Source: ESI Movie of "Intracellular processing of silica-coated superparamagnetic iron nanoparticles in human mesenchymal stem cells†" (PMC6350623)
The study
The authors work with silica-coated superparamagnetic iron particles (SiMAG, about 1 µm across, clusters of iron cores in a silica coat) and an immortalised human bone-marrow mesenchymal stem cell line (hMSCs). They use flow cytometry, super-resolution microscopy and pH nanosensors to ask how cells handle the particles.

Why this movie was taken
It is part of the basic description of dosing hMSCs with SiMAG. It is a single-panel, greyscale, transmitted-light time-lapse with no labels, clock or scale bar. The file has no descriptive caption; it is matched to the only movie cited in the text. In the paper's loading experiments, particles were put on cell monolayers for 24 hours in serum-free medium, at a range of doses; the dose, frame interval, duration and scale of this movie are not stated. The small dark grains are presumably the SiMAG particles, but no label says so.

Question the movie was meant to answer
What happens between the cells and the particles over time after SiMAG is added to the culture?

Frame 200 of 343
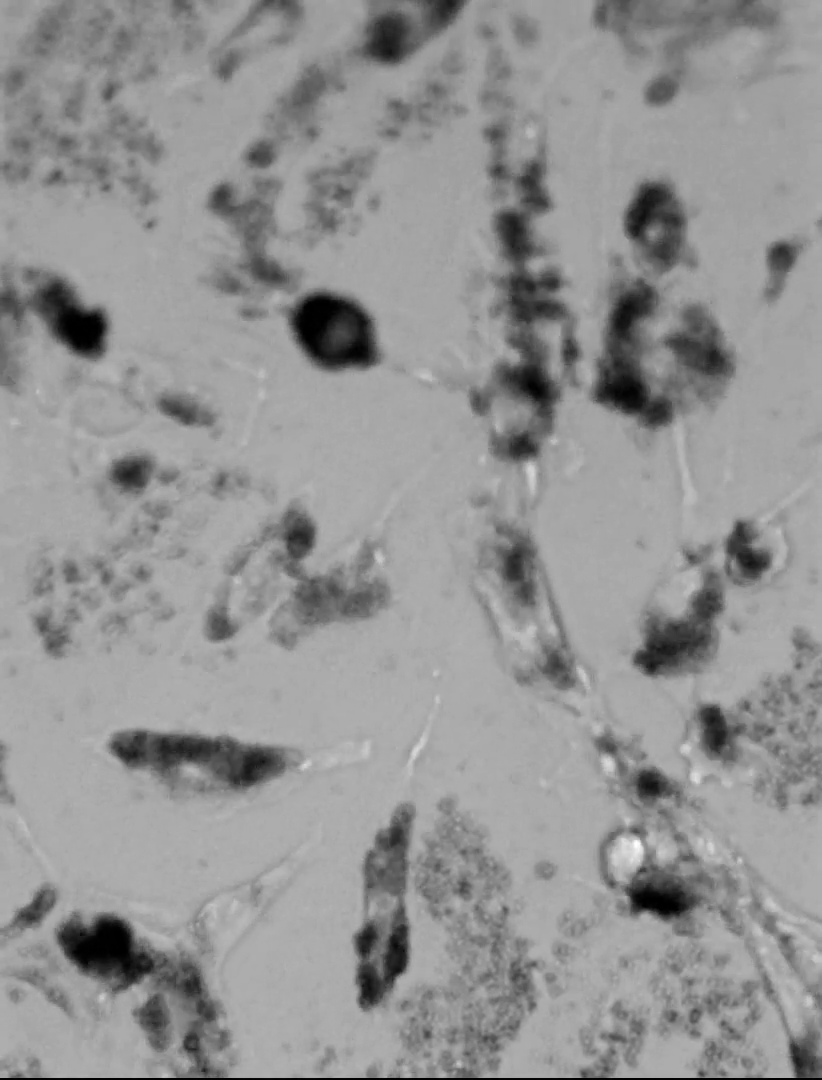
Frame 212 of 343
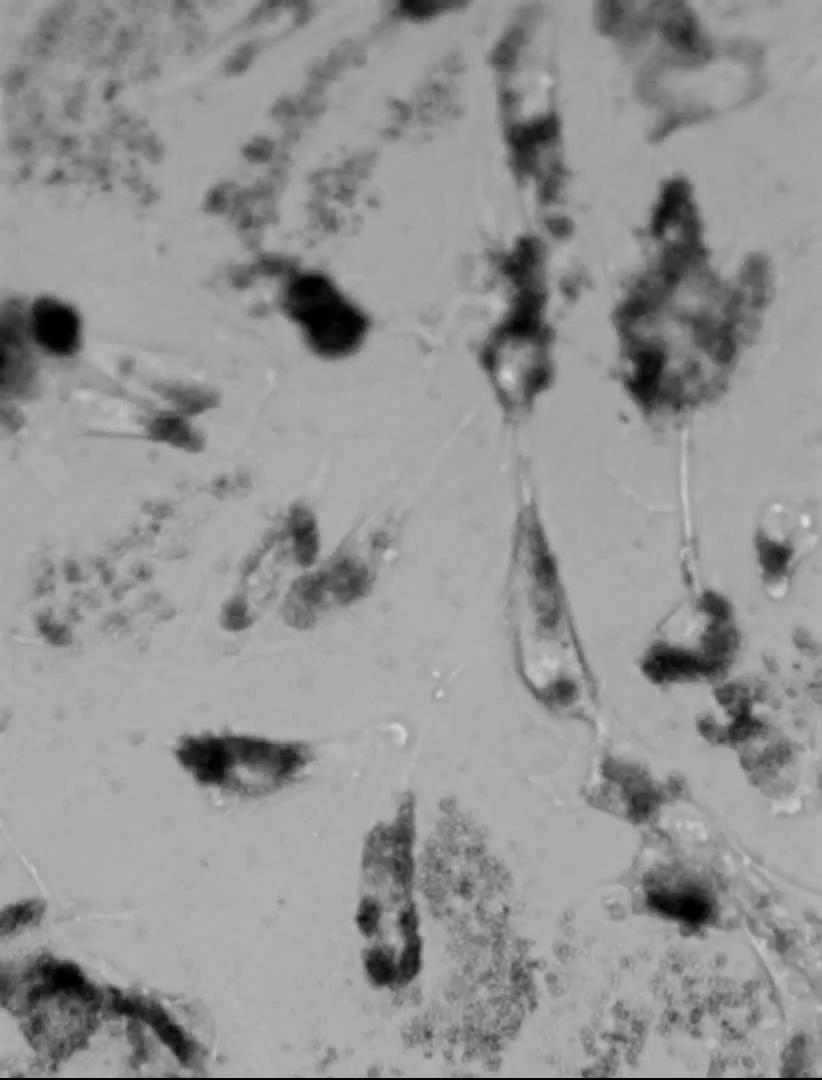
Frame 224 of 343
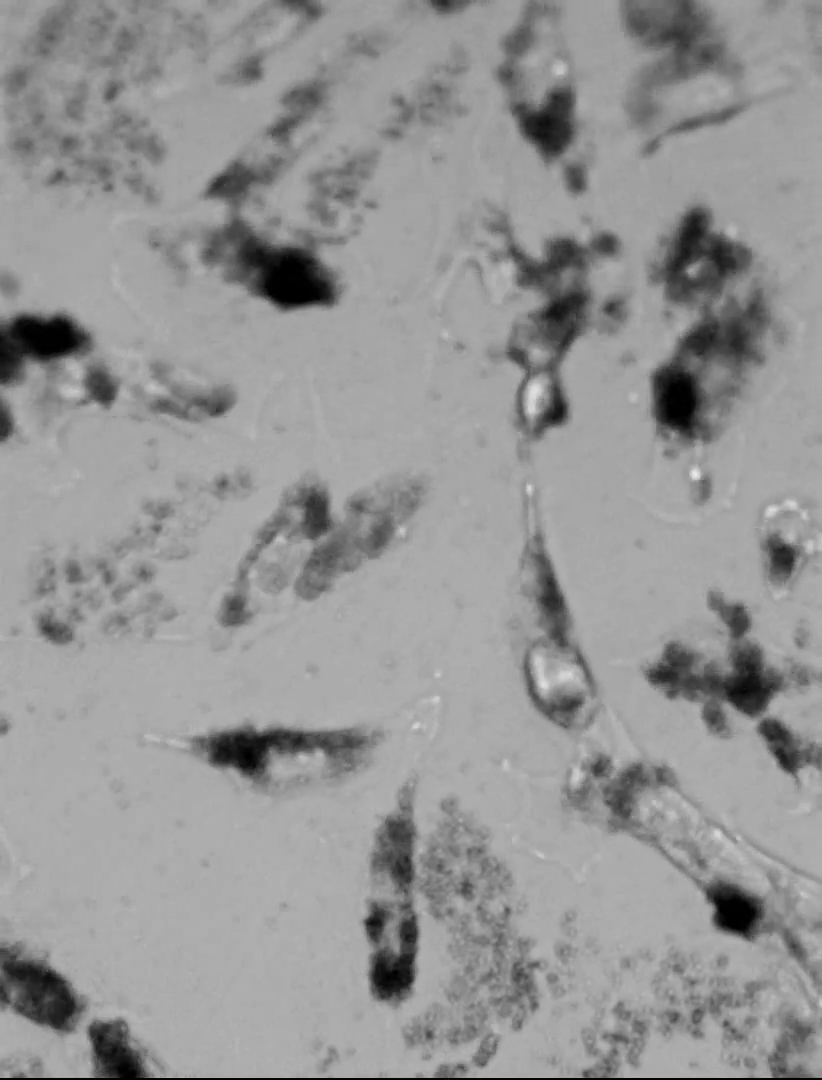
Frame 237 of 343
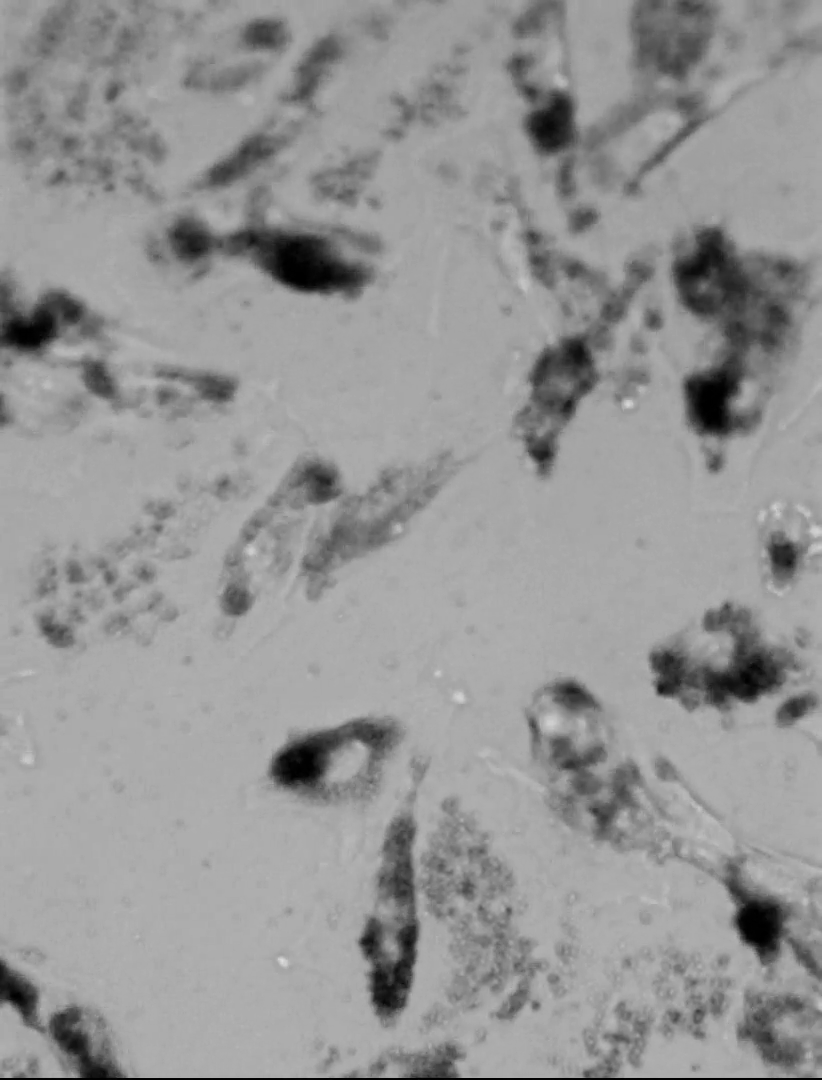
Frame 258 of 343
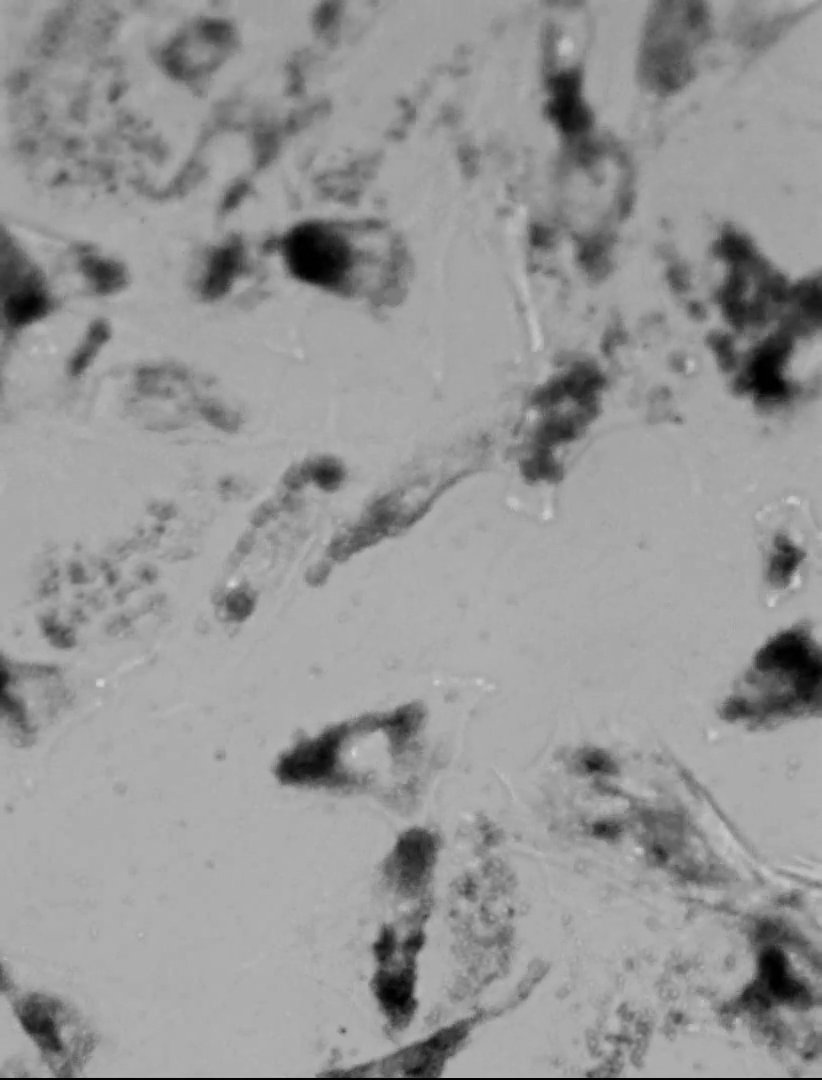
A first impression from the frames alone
A snapped tether delivers a grain knot to the neighbouring cell. Grains in the thin strand separate into two parts. The strand breaks near 236, and by 237 the upper knot lies against the lower daughter of the fifth division and stays there. Elastic recoil could therefore move cargo between cells without release or recapture. Tunnelling-nanotube transfer is known in other cells, but here breakage seems to do the moving. Ownership of the tether is unknown, so transfer between cells is inference.

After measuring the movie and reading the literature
Snapped strand pulls particle clump onto one cell
A stretched strand between two particle-loaded stem cells broke just below a clump of particles that had sat beside the lower, dividing cell, and within two frames the clump had pulled back onto the upper cell, but whether it thereby changed owner cannot be told in this unlabelled movie.

The test that would settle this finding, membrane labels on the two cells, cannot be run on this movie, and the substitute I could run was split. What follows is one event of two strand breaks examined.

Two stem cells, both carrying dark grains, are joined by a thin strand. The lower one divides at about frame 226 while keeping a long taper that points at its neighbour and holds a column of grains. Between 233 and 235 the column necks. Between 235 and 236 it parts below the upper clump, which jumps 104 px towards the upper cell, then 20 and 11 px; the lower stump moves 40 px the other way. The static background moves no more than 0.2 px. The severed piece holds 293 units of optical density and the upper-cell area gains 283 in that frame. That balance is approximate: both areas were already changing, the lower one lost 348, and the upper one went on rising later. A dark knot stays at the upper cell's edge for about 18 frames, then blends with its other grains. The observation stands.

Whether cargo passed between cells depends on who owned the strand at the clump. For the lower cell: the clump lies within its outline before it rounds up, a faint joint lies above the clump while the break is below, and the clump keeps its distance from the lower body as the upper cell draws away. Against: in 184-192 a bright tail from the upper mass reaches onto the same clump, and short-term movement follows the upper cell slightly better, r 0.38 against 0.14. The other break, frames 215-235, involves the upper cell's own tail, its patch was moving before the break, and one bead is unaccounted for. So I put passage between cells at about 0.4, with simple return to the owner as likely. Elastic recoil, and grains being inside the membrane, are untested.

The paper uses the movie only to show uptake; Figs. 2, 3, 5 and S1 and the supplement text show no strand or transfer. The nearest known work is silica particles passing through cell connections (PMC7600949); nanotubes under tension (PMC4476149) and pumping by retracting projections (PMC6837525) are also close. All that is left as new is that the place of a break may decide which cell keeps a clump. That is a lead from one unlabelled event, not a demonstrated mechanism.

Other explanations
1. Return to owner: the clump was on or in the tip of the upper cell's own tail overlapping the lower cell. For: tail meeting the clump in 184-192; r values; 1 of 1 other break is of this kind. Against: clump enclosed by the lower outline in 205-213; joint above it; upper spike ending near y 490-510 with grains from near 530 in 196-202. Not excluded; probability 0.45.
2. Third party: the taper is a thin separate cell or fragment beside the dividing cell. For: the round mitotic body looks distinct from the taper in 223-234. Against: one continuous outline in 205-213. Probability 0.1.
3. Leftover sister bridge. Against: a gap in 196-202, strand seen only from about 205; no division giving this pair was traced. Below 0.05.
4. Stage jump, splice or focus change. Against: static background and steady sharpness. Excluded.
5. Motor transport along an intact nanotube. Against: the upper grain tip stayed near y 540-547 in 230-234 until the column necked. Very unlikely.

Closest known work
Nearest: PMC7600949 (opened, passages): silica nanoparticles pass between macrophages and to cancer cells through nanotubes and thicker connections up to 1.4 um, with clusters in bulges. Same: silica particles and clumps in cell connections. Left as new here: only that a break on the far side of a clump decides, in one step, which end keeps it (1 event, ownership unproved).
PMC4476149 (opened, passages): endothelial nanotubes are under tension, straighten when an anchor detaches, persist through mitosis and carry dense granules. Differs: granules move along an intact tube.
PMC6837525 (opened, passages): retracting projections pump cytoplasm into a neighbour. Differs: pressure through temporary continuity, not tearing.
PMC9926842 (opened, passages): stromal-cell migrasomes on retraction fibres, later taken up by leukaemic cells. Differs: leave-behind then capture.
PMC3102083 (opened, passages): zebrafish bridges transfer membrane protein and occasionally fragment. Differs: no cargo division by breakage in the passages read.
PMC6781437 (abstract only): Eph/ephrin trogocytosis during contact repulsion; tearing off neighbour membrane is close in idea.
PMC3124493 (keyword read, no match); PMC4215694 (keyword hits only in references).

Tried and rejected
- Drift, focus or splice: rejected.
- One-frame dark jumps as a signature: not specific.
- Co-movement as an ownership test: indecisive. Long-term distance favours the lower cell; frame-to-frame r favours the upper.
- Second break as a repeat: not a clear one. A patch at (568,691) beside the lower cell in 215 is at (507,701) in 221, before the break, and (455,713) in 233. A bead at (572,714), density 50, leaves the strand at 222, but the lower cell's object gains only 19 (350 to 369), so it is not accounted for.
- Not run, with the call budget nearly spent: threshold and box sensitivity of the density balance; a systematic count of all strand breaks. Not possible here: membrane ownership, inside or outside position, laser cutting.
- The last literature search was refused, so 'not found elsewhere' is weak.

